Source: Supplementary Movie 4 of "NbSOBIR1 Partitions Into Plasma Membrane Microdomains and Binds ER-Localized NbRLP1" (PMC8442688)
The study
The authors transiently express tagged proteins in Nicotiana benthamiana leaves and ask how NbSOBIR1, a plasma membrane adaptor for immune receptors, behaves in the cell and how NbRLP1 relates to it, with or without ParA1, an elicitin from the pathogen Phytophthora parasitica.

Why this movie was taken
It films both proteins together after elicitin. Leaves co-expressing NbSOBIR1-mCherry (red) and NbRLP1-GFP (green) were infiltrated with 0.3 µM ParA1 and imaged from 30 min later, focusing on the periphery of a leaf epidermal cell. Single merged panel, Zeiss LSM880 confocal with Airyscan. The caption states one image every 5 s for 16 min in total; the file has 150 frames, fewer than that implies, so exact frame times are unsure. No clock is printed. Scale bar 5 µm.

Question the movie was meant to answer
How are the red and green signals distributed near the cell surface after ParA1, and do their pattern, position or abundance change over time?

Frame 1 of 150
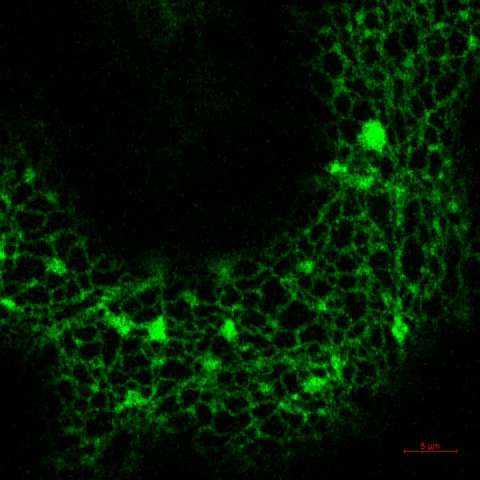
In this epidermal cell, a thin layer of cytoplasm lies between the plasma membrane and the large vacuole, and much of the cell's endoplasmic reticulum (ER) is spread through it. Receptor-like proteins such as NbRLP1 lack a kinase domain and are thought to signal through adaptors such as NbSOBIR1, which many of them bind even before any ligand arrives [PMC6637861]. Both are membrane proteins made and folded in the ER, then normally exported through the Golgi to the plasma membrane; in related systems, ligand perception recruits a co-receptor and can trigger endocytosis. The experiment asks whether the elicitin ParA1 changes where the two proteins sit, or how much of each is present.

At the start, about 30 minutes after ParA1, NbRLP1-GFP marks a polygonal network of tubules joined at three-way junctions, with meshes roughly 1–3 µm wide. This is the architecture of cortical ER, so much of the visible receptor is probably still in the ER, perhaps partly because of overexpression. Brighter patches up to about 2.5 µm across may be small ER sheets or local accumulations; without markers, other compartments remain possible. The empty central region is probably where the optical section leaves the cortex.

NbSOBIR1-mCherry gives no signal, not even a haze over the cell, so its channel is probably not displayed here and its absence says nothing about the protein.

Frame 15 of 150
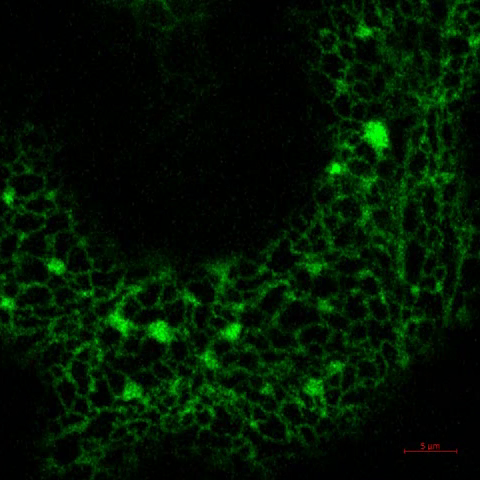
The cortical ER carrying NbRLP1-GFP is being remodelled continuously while staying anchored at certain places. Over 14 frames (about 70 seconds if they are 5 s apart), tubules shift and polygons change shape across the cortex, yet most of the larger NbRLP1-rich patches stay within about a micrometre of where they began. In other plant cells, myosin XI motors remodel the ER around more persistent tubules and sheets [PMC4033215], and some ER sites stay tethered to the plasma membrane [PMC5100027]; these steady patches could be held that way, though no tether marker is present.

Along the right flank, a long straight ER strand thickens midway through the interval, then thins and loosens. Its shape suggests ER gathered along an actin bundle. The patch at its lower end disappears as this happens, perhaps spreading into the strand or leaving the focal plane.

NbRLP1 shows no clear shift from ER to plasma membrane or vesicles; NbSOBIR1's channel is still not displayed. Such motion is normal for plant ER, so it cannot be credited to ParA1 here.

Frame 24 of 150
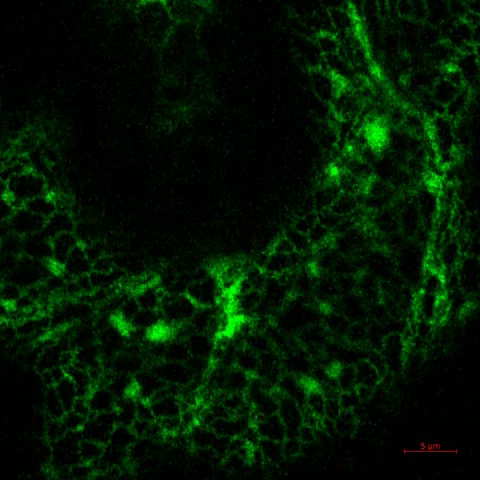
The cortical ER is being drawn into thick strands along several tracks while the polygonal network persists between them. Over 9 frames (about 45 seconds if they are 5 s apart), NbRLP1-labelled ER on the right flank gathers into strands that branch, loosen and re-form, ending as one long curved strand. To the lower left, polygons give way to parallel strands. This pattern fits myosin-driven streaming of ER along actin bundles, though neither is labelled.

In the lower centre, a thin strand appears beside a steady NbRLP1-rich patch, meets it, then abruptly thickens into a mass about 7 µm long. Inflowing ER or an opening sheet probably concentrates the receptor here; new synthesis would be too slow. A smaller patch just below had vanished earlier, perhaps by merging with this one. Most other large patches hold position, so anchoring appears local and can coexist with flow.

NbRLP1 still follows ER-like structures, and NbSOBIR1's channel is not displayed; without an untreated cell in view, the streaming cannot be attributed to ParA1.

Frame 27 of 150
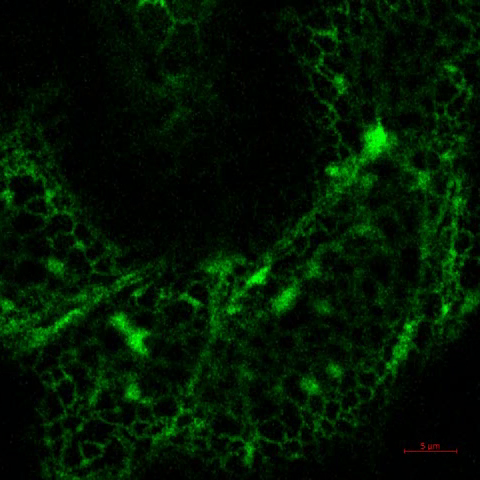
The flow of ER through the cortex switches tracks, and some NbRLP1-rich patches that had looked anchored now move. Over 3 frames, the upper right-flank strand shortens toward the large patch beside it while a new straight strand, about 20 µm long, forms from that patch to the lower centre. Behind the withdrawing strand the network shows as open polygons again. ER probably detaches from one actin track and is drawn along another, though actin is unlabelled.

The lower-central mass splits: a thin strand draws out, and a compact NbRLP1-rich body appears to leave sideways, jumping about 4–5 µm between two frames (near 1 µm/s if frames are 5 s apart, plausible for myosin-driven streaming), then stopping. So that mass was not only an ER sheet or inflow, as I suggested; it probably included a mobile body. To its left, one patch drifts about 2 µm to meet its neighbour; fusion is unresolved.

NbRLP1 stays ER-like overall, and NbSOBIR1's channel is still not displayed.

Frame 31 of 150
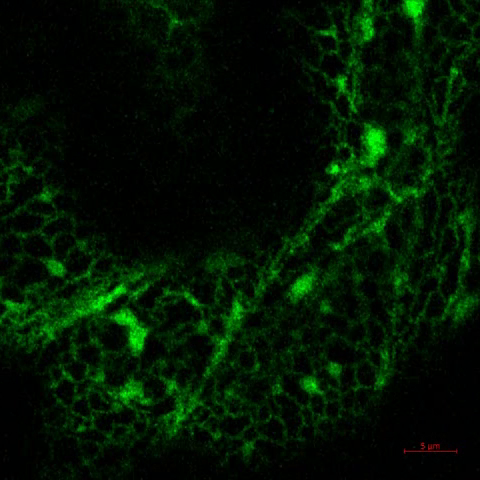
The compact NbRLP1-rich bodies in the lower centre now behave like parts of the flowing ER. Over 4 frames, one shifts about 4 µm toward the lower cortex, dims, and its signal becomes continuous with a straight strand about 12 µm long. Its neighbour is briefly part of a long strand running up the right flank, then is compact again about 2 µm farther along. This weakens my reading of a separate mobile body: ER membrane probably gathers and stretches as pulling on actin tracks changes, although bodies passing along a strand could look similar.

The left bundle gathers briefly into a dense bar and loosens again, while the lower right strand gives way to finer tubules and open polygons. The mid-cortex polygons are hazy earlier in the interval and clearer at its end, so the focal plane probably shifts back toward the surface. Two NbRLP1-rich masses that appear at the upper right in the last frame may therefore have come into focus as well as been carried in; synthesis would be too slow. The bent patch beneath the left bundle and the lower-right pair stay put, which fits local anchoring. NbSOBIR1's channel is still not displayed.

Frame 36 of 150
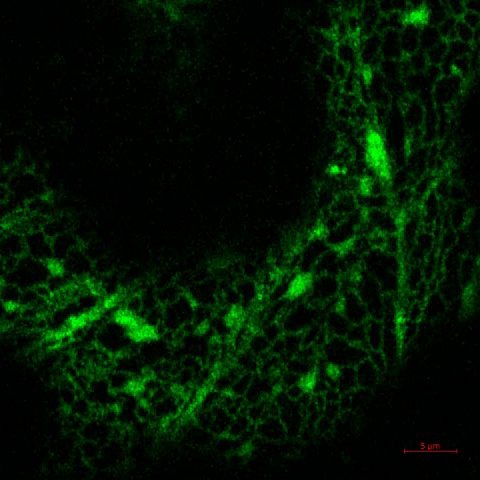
The cortical ER switches tracks again, and its dense NbRLP1-rich patches now look like deformable membrane held at particular points. Over 5 frames (about 25 seconds if they are 5 s apart), the diagonal strand between the right flank and lower centre broadens into parallel strands, then its upper half loosens into open polygons. As it does so, a straight strand about 15 µm long consolidates down the right flank, and the large patch above it stretches toward it, probably because ER is being pulled onto another actin track.

The bent patch beneath the left bundle straightens as its lower end swings outward by 1–2 µm while its upper end stays nearly fixed. I had said this patch stays put; anchoring at one end fits better. Another patch in the lower centre is briefly continuous with the passing strand, then is compact again almost where it started, so contact with the stream need not carry a patch away.

NbRLP1 shows no net redistribution from the ER, and NbSOBIR1's channel is still not displayed.

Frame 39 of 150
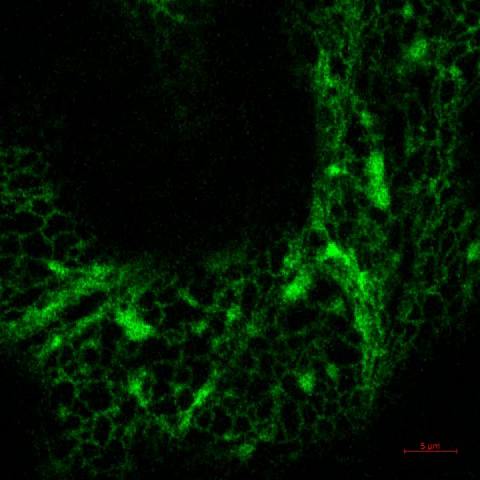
The ER stream along the right flank moves to an inner track and bends around a point that seems to hold. Over 3 frames, the straight strand broadens, then loosens into fine network, and within one frame NbRLP1-rich ER gathers into a thick curved bundle about 3–4 µm closer to the cell's empty centre. The bundle's upper bend coincides with a small patch that stayed within about a micrometre while the old strand dissolved. That patch may be a tethered site where passing ER is caught, though crossing actin bundles could produce the same bend.

The large right-flank patch slides about 2 µm along the former track, meets the smaller patch below it, and the two remain as one two-lobed mass, which suggests ER coalescence, although overlap is not excluded. An upper-right patch jumps about 3 µm in one step and then stops, so transport is intermittent. The lower-right pair again holds still.

NbRLP1 remains ER-like, and NbSOBIR1's channel is still not displayed.

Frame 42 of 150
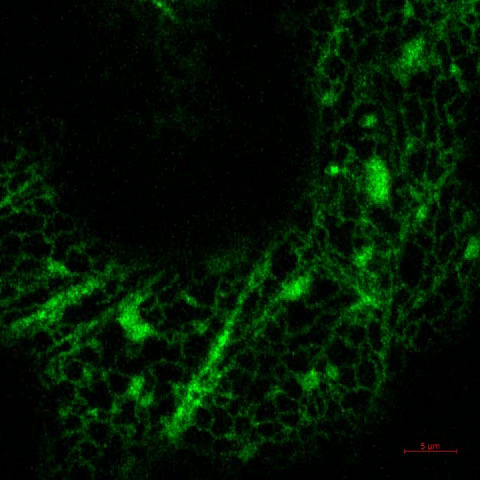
The ER stream leaves the curved right-flank bundle and re-forms on a diagonal track along the inner side of the cortex. Over 3 frames the bundle breaks up within one frame and thins to network, while a strand about 18 µm long gathers from the inner flank to the lower centre. Its densest NbRLP1 segment then lies successively farther down, by about 5 µm and then 2 µm. This suggests membrane carried toward the lower end, at up to about 1 µm/s if frames are 5 s apart, a speed that would fit myosin-driven flow. Upstream, the inner flank opens into polygons.

I suggested that the bundle's bend was a tethered site, but its dense patch shifts about 3 µm as the bundle breaks and only then holds, so any attachment was temporary. By contrast, the patch beside the new stream stays put. The two-lobed right-flank mass rounds into one, strengthening the case for coalescence.

NbRLP1 remains ER-like, and NbSOBIR1's channel is still not displayed.

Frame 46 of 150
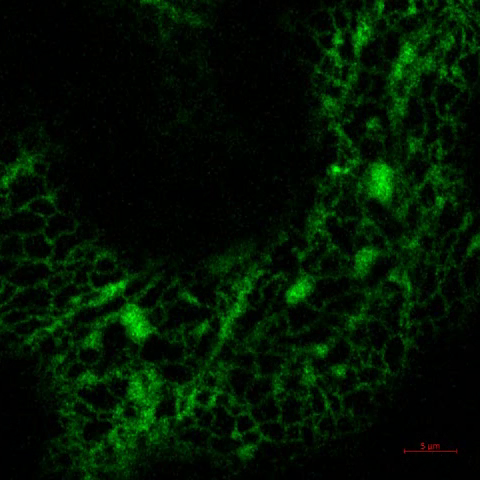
The diagonal ER stream drains and its membrane probably unloads into the lower cortex. Over 4 frames (about 20 seconds if they are 5 s apart), NbRLP1-GFP first gathers at the strand's lower tip, then the strand thins to a remnant while dense, cloudy ER spreads beyond that end and engulfs the small paired patch nearby. This order supports the flow direction I inferred, and suggests that arriving ER spreads into crowded tubules or small sheets once it leaves the actin track, although some could have risen into focus.

The left bundle condenses into a bar, stretches into a thin strand, then loosens, while the bent patch below it rounds up without leaving its place. At the upper right, a compact patch opens out and is drawn into a strand about 6 µm long. The lower-right pair, which I described as still, now fragments and shifts, so its anchoring was temporary. The large right-flank mass stays fixed.

NbRLP1 remains ER-like, and NbSOBIR1's channel is still not displayed.

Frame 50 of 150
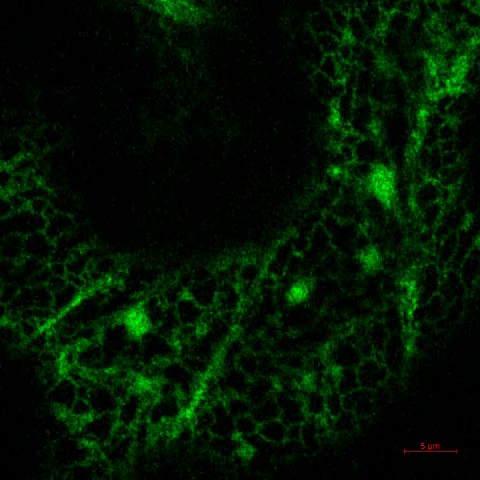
The diagonal ER track refills almost at once, so its earlier thinning was a pause between pulses, not the end of the stream as I implied. Within one frame a thick NbRLP1-labelled strand re-forms along nearly the same path. It becomes densest near its lower end, where signal fans out, then narrows and loosens over the next two frames. An actin bundle probably persists there while the membrane load varies. Beside it, the cloudy ER in the lower cortex opens back into polygons, so the crowding was transient.

A second strand forms along the outer right flank, its dense part soon lying several micrometres farther down; by the end a dense upper-right mass feeds into a strand in line with it. The patch beneath the left bundle bends, extends a short projection and rounds up again in place, which favours deformable membrane with local attachment.

NbRLP1 remains ER-like, and NbSOBIR1's channel is still not displayed.

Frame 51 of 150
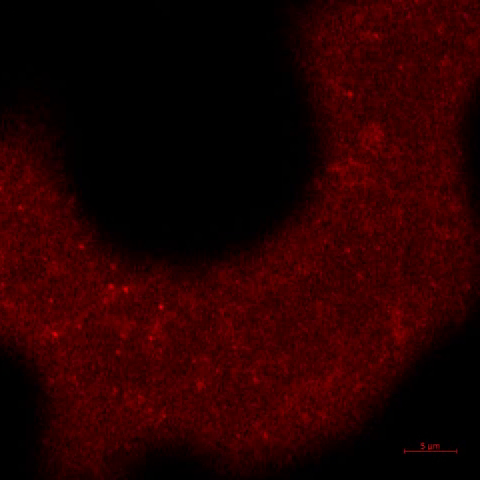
The cell did not lose its ER or swap one protein for the other. The movie switches from the NbRLP1-GFP channel to NbSOBIR1-mCherry, since the whole network vanishes in one frame while the cortex keeps nearly the same outline. The sequence may also restart here, so frame-based times and speeds are uncertain.

NbSOBIR1 forms a nearly continuous, finely mottled layer across the cortex, with no clear polygons or thick strands, as expected for a plasma membrane protein seen face-on. Thus most visible NbSOBIR1 probably reaches the cell surface, while most visible NbRLP1 remains in ER-like membrane. Scattered puncta under 1 µm could be endosomes, Golgi-derived vesicles or membrane clusters. A few faint, broader patches on the right flank may be an ER pool or GFP bleed-through. One frame cannot show whether ParA1 influences any of this.

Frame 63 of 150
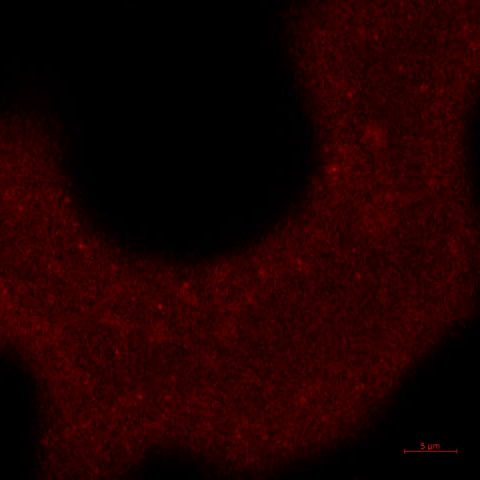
NbSOBIR1 stays spread through the cortical layer, as expected for a plasma membrane pool, while its puncta behave in two ways. Over roughly 60–75 seconds, several, including ones at the left inner rim, lower centre and upper right, hold within a few tenths of a micrometre. They could be membrane clusters or docked vesicles, since free endosomes or Golgi bodies would usually travel farther. Others, such as the close pair in the lower left, disappear within a few frames, by moving, leaving focus or dispersing.

NbSOBIR1-mCherry dims gradually across the whole cortex without a matching rise in puncta, so photobleaching or slight focus drift is likelier than endocytosis.

The broad right-flank patch persists, but the lower-right one is gone about midway. A patch at the lower end of the right-flank ER was lost similarly early in the NbRLP1 sequence, which favours a restart at the channel switch. These patches probably report a small ER pool of NbSOBIR1 or GFP bleed-through.

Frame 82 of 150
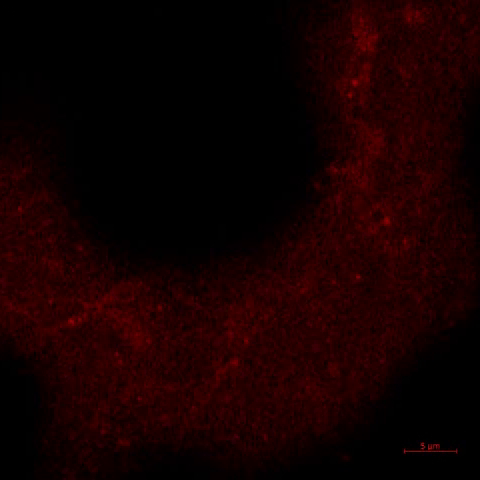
NbSOBIR1 now shows two pools: the diffuse, probably plasma membrane layer persists, while streaming structures appear beneath or within it. Over a nominal 95 seconds or so, a long strand forms and loosens along the right flank. Beaded strands then come and go at the lower left, above a patch that broadens, and the upper right flank thickens last. This closely repeats the order of ER events in the NbRLP1 sequence 50 frames earlier, which strengthens the case that the same recording restarted. The strands therefore probably carry NbSOBIR1 still in the ER, although GFP bleed-through would look identical.

Compact bodies appear on or near these tracks for only a frame or so, as expected of Golgi bodies, endosomes or dense ER carried along actin. A few smaller puncta instead hold position, which supports clusters or docked vesicles.

The layer first dims at its centre while its margins stay bright and spread, as if the optical section sinks through the domed outer wall. Then, over about three frames near the end, the centre brightens by about 40%, the margins dim and the layer's outline shrinks by about a quarter. That reversal is refocusing toward the surface, not delivery or endocytosis of NbSOBIR1, and the deeper section beforehand may be why more streaming bodies came into view.

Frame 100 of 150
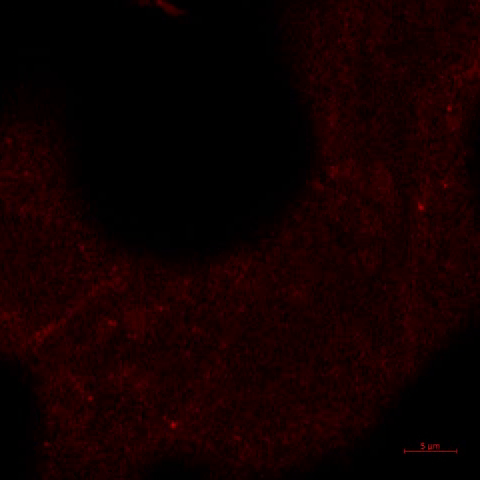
NbSOBIR1-mCherry again shows the ER stream filling and emptying in pulses, while the surface layer stays diffuse. Over a nominal 90 seconds, a straight strand gathers from the inner right flank to the lower centre, nearly fades, re-forms on almost the same path, then is lost. The left bundle condenses and thins, the patch beneath it ends up rounder, and a beaded strand appears on the outer right flank. These events match the NbRLP1 sequence 50 frames earlier, making a restart very likely, so they describe the same ER in a second channel rather than a later response to ParA1. A small ER pool of NbSOBIR1 or GFP bleed-through could produce them.

Puncta at the left inner rim and lower centre recur at the same sites while others change along the strands, consistent with clusters or docked vesicles alongside moving compartments. The centre of the layer dims by about 40% while its margins hold their brightness and spread outward again, so the focal plane probably sinks once more on top of photobleaching. Neither points to loss of NbSOBIR1 from the membrane.

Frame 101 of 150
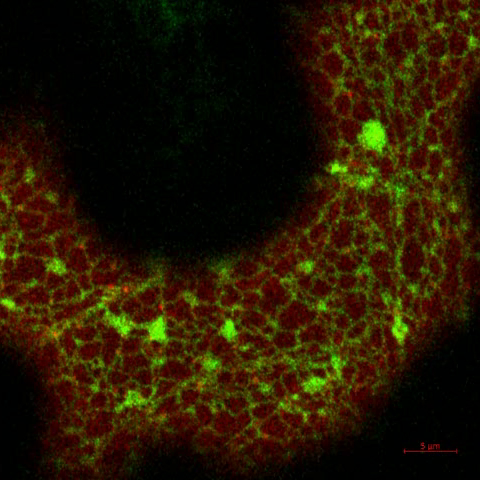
The cell did not suddenly regain NbSOBIR1 or rebuild its ER. The same recording restarts here with both channels merged, since NbRLP1's polygons and large patches return in one frame and NbSOBIR1-mCherry is bright again. The jump says nothing about a response to ParA1.

Seen together, the proteins occupy largely different membranes. NbSOBIR1 fills the meshes between NbRLP1-labelled tubules and extends slightly beyond the network at the cortical margin, as expected for plasma membrane lying over the ER. It is also about a quarter to a third brighter over the densest NbRLP1-labelled ER than in typical cortex, so a smaller share may sit in the ER itself, unless GFP bleeds into its channel. Small NbSOBIR1 puncta near the left bundle lie beside the NbRLP1-rich patches rather than within them, so they are probably not the same ER accumulations. Cortical ER lies too close to the plasma membrane for overlap to show binding.

If these 50 frames span the whole 16 minutes, frames are about 19 s apart and speeds worked out at 5 s per frame are about fourfold too high.

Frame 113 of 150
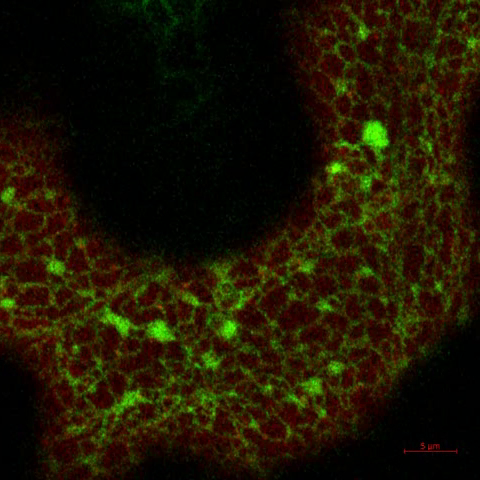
The cortical ER repeats its first remodelling cycle, as expected for a third pass through the same recording. On the right flank, NbRLP1-labelled ER tightens into a straight strand; the patch at its lower end then vanishes as the strand thickens and reaches past that site, and an outer parallel strand follows. Both have largely loosened by the end. The sequence fits ER being drawn along actin tracks, with the patch merging into the strand or leaving focus.

Meanwhile NbSOBIR1 remains diffuse within the meshes and rises only slightly along the thickening strand, so the surface layer seems largely uncoupled from ER flow. Its overall dimming is probably mostly bleaching. Some small puncta near the left bundle disappear, but one just beside the patches there holds its place, as the large NbRLP1 patches do, so it could be a membrane cluster or docked vesicle.

A faint NbRLP1 network sharpens in the upper part of the empty region without detectable NbSOBIR1. It may be deeper ER away from the plasma membrane, or belong to another cell, but NbSOBIR1 could be below detection.

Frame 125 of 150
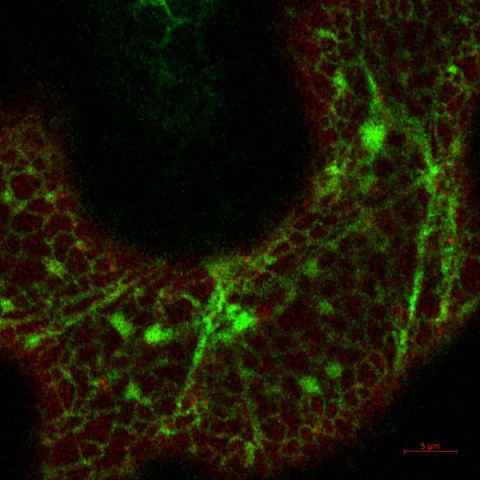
NbSOBIR1 now appears in compact, moving bodies as well as in the surface layer. As NbRLP1-labelled strands form on the outer right flank and at the left, NbSOBIR1-rich bodies appear beside them, at the left bundle's tip and along the new central strand, mostly for a frame or so and with little NbRLP1 at that instant. Their separation needs care: NbSOBIR1's pattern matches NbRLP1's about midway between one frame and the next, so the channels were very probably scanned in turn and a moving body shifts between them. One body beside the central strand lies about where NbRLP1-rich ER arrives a frame later. Golgi or endosomes carried along actin fit, but dense ER also does, and plastid autofluorescence is possible; no marker separates these.

GFP bleed-through alone fits poorly, because the NbRLP1 network in the otherwise empty region gives almost no NbSOBIR1 signal, while comparably bright cortical ER does. In the lower centre, the smaller patch merges with or slides under its neighbour; a thin strand then crosses that patch, and its lower end shifts sideways as it thickens to about 13 µm, leaving the patch lobed but nearly in place. Pulling can thus deform ER without carrying it off.

NbSOBIR1's surface layer stays diffuse, and nothing here isolates a ParA1 effect.

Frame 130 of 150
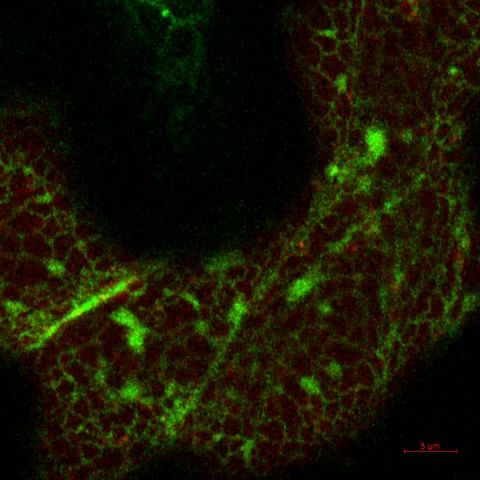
The two NbRLP1-rich ER patches beneath the left bundle appear to coalesce: they approach, touch, and remain one bent, continuous body through the last four frames. I had left fusion open at this point in the first pass; this persistence favours it, although overlap would look similar.

NbRLP1-labelled ER also leaves the outer right-flank strand, which opens into polygons as material gathers on inner diagonal tracks. One dense body there stretches into a strand and becomes compact again, fitting ER deformed by pulling along actin.

The left bundle condenses into a bar, and NbSOBIR1 signal now runs along part of it, strongest at one edge and the inner tip. For its NbRLP1 content the bar carries about twice the NbSOBIR1 of the large patches, so simple GFP bleed-through does not explain it. The sideways offset itself may only reflect ER moving between channel scans; Golgi or endosomes on the same track, or an ER pool of NbSOBIR1, could supply the signal.

Elsewhere, NbSOBIR1's surface layer remains diffuse in the meshes and collects only weakly on the other new strands.

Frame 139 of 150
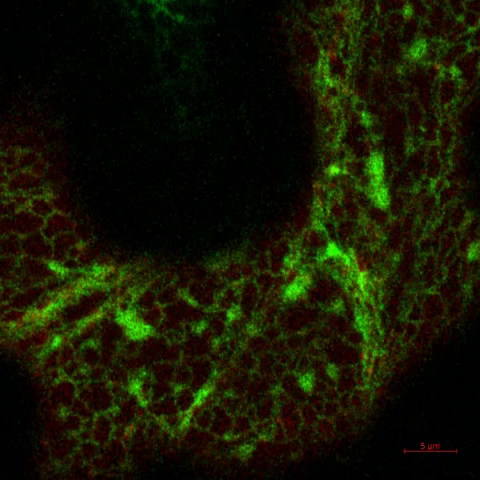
The cortical ER switches actin tracks again, and the thick strands now seem to be shared traffic lanes. NbRLP1-labelled ER first gathers along the diagonal, thins there as a straight strand forms down the right flank, then converges into a curved bundle nearer the cell's empty centre. NbSOBIR1 appears along that bundle's outer edge and lower end, and among the parallel strands into which the left bar has opened. The large ER patches also carry NbSOBIR1 signal, but for their NbRLP1 content only about half as much as the left strands and parts of the bundle, so GFP bleed-through alone cannot explain the strands. Golgi or endosomes moving along the same actin would fit, as would an unevenly spread ER pool of NbSOBIR1.

The bent patch beneath the left bundle stays single for nine more frames, and the large right-flank patch lengthens to about 5 µm as it meets its smaller neighbour; both favour coalescence. At the start of the interval NbSOBIR1's surface layer abruptly evens out and its margins fade, which is a return of focus to the cell surface. The layer persists, with no visible mass internalisation.

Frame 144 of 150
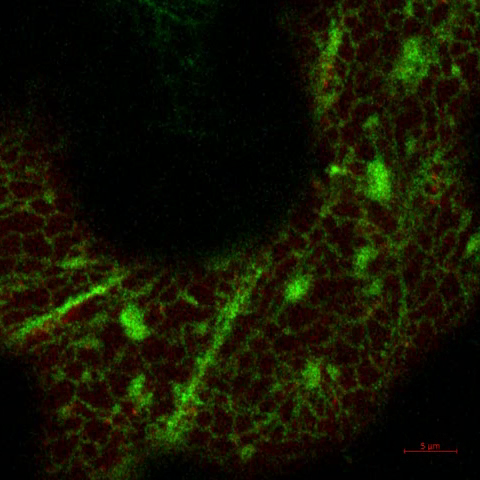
The ER stream moves from the curved right-flank bundle to the inner diagonal track, and this pass shows NbSOBIR1 travelling on the track without staying matched to NbRLP1. As the bundle breaks up, leaving a compact NbRLP1 patch, a strand fills down to the lower centre. NbSOBIR1 first lies in spots and along the edges of this strand, then mostly near its lower end while NbRLP1 still fills its length.

The left strands condense into one thin NbRLP1 strand, with NbSOBIR1 in clumps just beside it. Because NbSOBIR1 is imaged about half a frame later than NbRLP1, part of this offset is simply movement. The near-absence of NbSOBIR1 along the diagonal's middle is harder to explain that way, since NbRLP1 fills it in the frames before and after. That modestly favours separate carriers, probably Golgi or endosomes, sharing actin tracks with the ER over an evenly mixed ER pool.

The two-lobed right-flank mass shortens and rounds, supporting coalescence. Fine tubules radiate from a lower-right patch, so it is probably a local ER sheet or dense junction rather than a free vesicle. NbSOBIR1's surface layer stays diffuse in the meshes.

